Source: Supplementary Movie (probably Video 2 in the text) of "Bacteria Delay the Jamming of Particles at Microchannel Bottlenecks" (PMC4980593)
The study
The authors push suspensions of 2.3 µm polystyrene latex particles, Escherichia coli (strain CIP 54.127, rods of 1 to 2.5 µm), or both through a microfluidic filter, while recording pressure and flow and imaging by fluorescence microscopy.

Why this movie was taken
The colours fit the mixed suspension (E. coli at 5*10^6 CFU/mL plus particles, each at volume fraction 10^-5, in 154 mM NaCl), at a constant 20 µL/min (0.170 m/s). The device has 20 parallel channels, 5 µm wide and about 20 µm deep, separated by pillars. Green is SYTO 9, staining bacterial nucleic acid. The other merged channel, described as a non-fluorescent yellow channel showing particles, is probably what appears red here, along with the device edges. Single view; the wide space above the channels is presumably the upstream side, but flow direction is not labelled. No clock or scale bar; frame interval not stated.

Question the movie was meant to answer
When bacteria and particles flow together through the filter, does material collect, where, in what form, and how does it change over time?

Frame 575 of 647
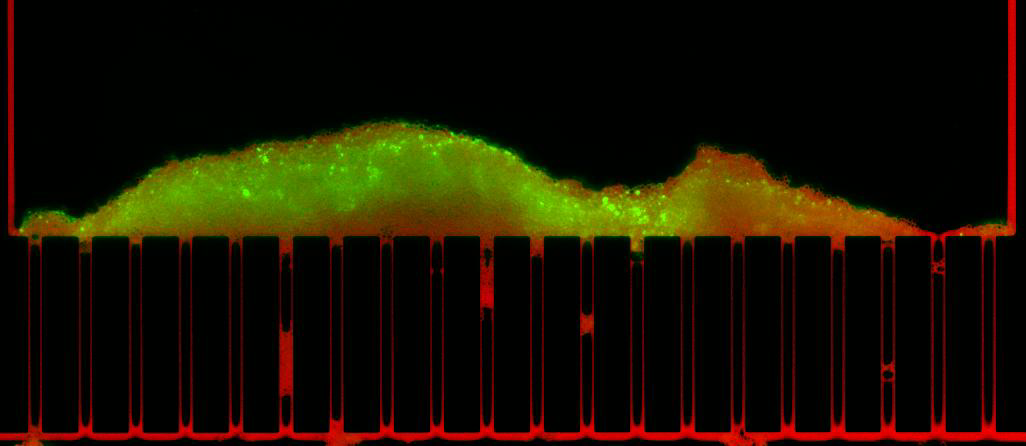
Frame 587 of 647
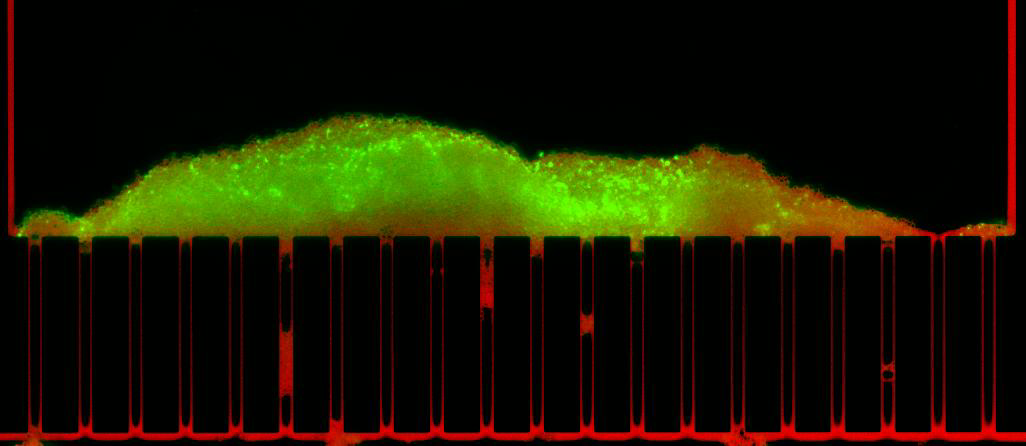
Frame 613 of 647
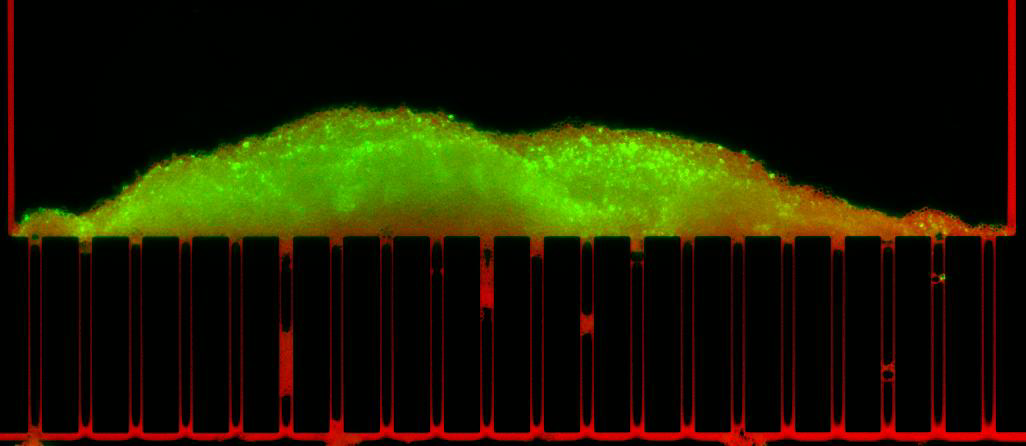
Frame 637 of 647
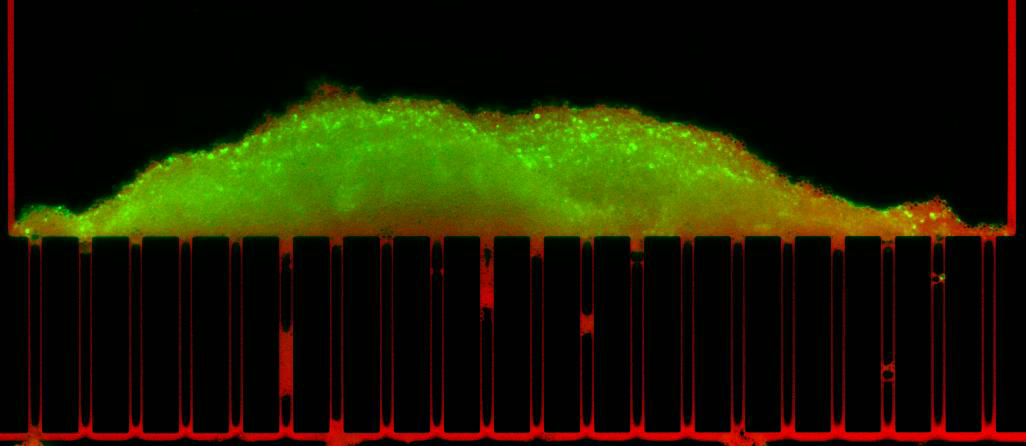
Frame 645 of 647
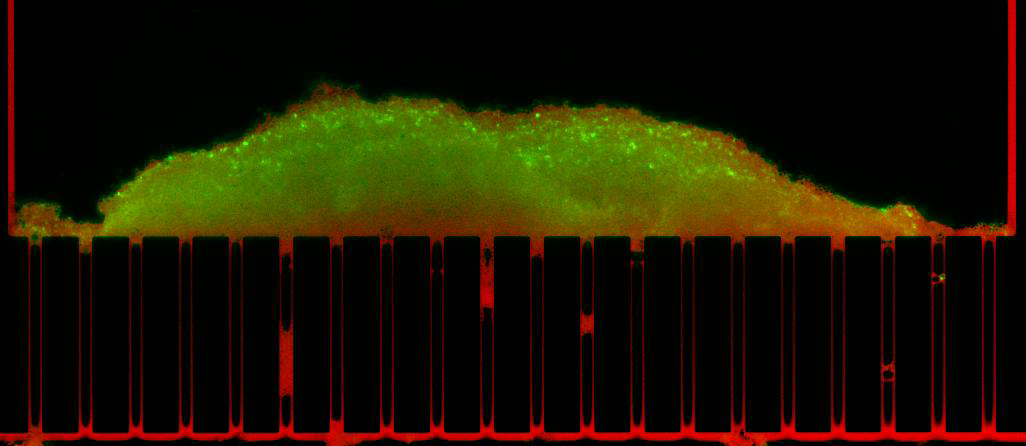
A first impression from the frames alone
Old cake interior regains SYTO 9 within a few frames, with almost no added volume there. After the notch fills, SYTO 9 brightens strongly at depth by frames 575 to 591, while the left crest hardly changes. Bright patches appear inside existing material. Growth or slight compaction is too small to explain this. E. coli forced between the larger beads could explain it (deep-bed capture inside a cake), as could free dye restaining bleached cells, or stained cells becoming permeable under raised pressure. Discrete new clumps favour cells, whereas the smooth background rise favours dye. Both may act.

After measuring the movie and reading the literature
Filter cake suddenly glows when flow is blocked
When the last large gap in a cake of beads and bacteria plugs, the inside of the old cake becomes about 1.6 to 1.8 times greener within 20 frames with little added volume; the authors already report this as bacteria seeping in, and this one movie cannot tell new cells from fresh dye.

When beads and E. coli are pushed together through the filter, a cake covers most entrances but leaves notches. Between frames 569 and 571 the large central notch plugs. In the same sampled step the left and dome crests mostly sink 1.5-3.7 px and the interior of the old cake begins to brighten. By 589 green is x1.63 in the left cake, x1.83 in the dome and x1.43 in the right cake, 3 of 3 regions, while the left outline changes by only -1.7% to +5.6%. Open channels stay level and two isolated objects give x0.93 and x1.00. The first reader's observation stands for this one event.

What causes it is not tested here: there is no dye-only chase, no second-colour cells and no local flow measurement. The simplest biology is forced perfusion. With the notch plugged, feed carrying stained cells and free dye must cross the cake. Of 58 bright points inside it at 575, 44 are at new positions, against 0-5 per region in each of twelve control windows. Some cells or clumps probably lodge there. But most of the gain is smooth, and only 25 of 44 new points keep half their amplitude at 601 and 19 of 44 at 631, so lasting deposition is not shown. Of five other detected closures, three come with a small rise at the 92nd-96th percentile and two do not; that supports the idea only weakly.

The finding is already in print. The supplement says total flow blocking 'induces the greening of the deposit', probably by percolation of bacteria, and S2 and S3 plot it with particles and pressure. Figure 9b shows this very plug at 5,690-5,720 s, matching 10 s per frame. Separating puncta from smooth glow is added here, but it does not overturn the authors' reading.

One leftover is the end of the file. From 625-631 to 645-647 four of four cake boxes fall to 0.61-0.72. Seven of seven off-cake points, five objects, fall too, to 0.72-0.92, so part of this is common to the field. The excess in the cake could mean that staining depends on fresh supply; SYTO 9 may be dye-limited at high E. coli density. Bleaching, cell loss and a small focus change remain open. The published green curve stops near the start of this fade.

Verdict: observation confirmed, explanation partly supported, already in the source paper.

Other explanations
1. Cells alone (authors' reading, 'probably'). For: new puncta, changed texture, pressure link; smooth light could be blurred cells in a cake about 20 um deep. Against: puncta fade and the cake dims in place at the end. About 0.4.

2. Dye alone. For: diffuse majority, earlier slow dimming (dome box about 84 to 60), partial reversal. Against: 44 new puncta and changed texture. About 0.15.

3. Both together, about 0.35.

4. Cells made permeable by pressure: untested; SYTO 9 already enters intact cells. Under 0.05.

5. Growth or compaction: -1.7% to +5.6% outline against +28% to +69% green. Too small.

6. Lamp, gain or focus for the rise: two isolated objects x0.93 and x1.00 and flat channels. Rejected. Glare may add next to the notch and to the plug beneath the cake.

7. For the final fade: a common loss (lamp, bleaching, slight focus) accounts for part, since 7 of 7 off-cake points fall. The remainder could be dye loss, cells flushed out or bleaching without fresh supply; not separated.

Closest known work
Nearest: PMC4980593 (source, opened), which has the same event, curve and main explanation. Left over here: puncta counts, depth profile and the final partial fade; none proves another mechanism.

PMC8213765 (opened, passages): pressure steps compress soft microgel cakes, partly reversibly; no bacteria or stain in the passages read.

PMC6646390 (opened, passages): bead and polymer fouling in a microfluidic membrane mimic; no late entry of cells into an old cake in the passages read.

PMC7494787 (opened, passages): at the highest bacterial densities SYTO 9 intensity depended on 0.5 or 1 uM dye, possibly dye-limited; no flow or cake.

PMC6102238 and PMC4243816: search openings only. Pore cross-talk in clogging; and eGFP replacing SYTO 9 for in situ quantification because SYTO 9 inhibited growth.

Ten-search limit not used up: seven searches, openly licensed papers only.

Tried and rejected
Lamp or gain jump for the rise; drift, growth and compaction; rim-to-base front.

Pure scaling of old texture: slopes -0.21 left and -0.65 dome by 575, but control slopes are also negative (-0.10, -0.33), so weak.

My first wording that most puncta persist was wrong: 25 of 44 at 601, 19 of 44 at 631. My first use of a single spot to exclude a lamp change at the end was too strong: 7 of 7 points fall. My first claim that other closures are followed by rises is narrowed to 3 of 5.

Left-cake swelling at 385-455: explained by surface growth in the kymographs. Early-clump bleaching rate: box missed the clump, not used. Cell mass balance: rests on unknown bead retention, no claim. Defocus as cause of the fade: at most 5% by blurring, though wall gradient also falls 7.5 to 7.1 and red interior texture 3.3 to 2.9.

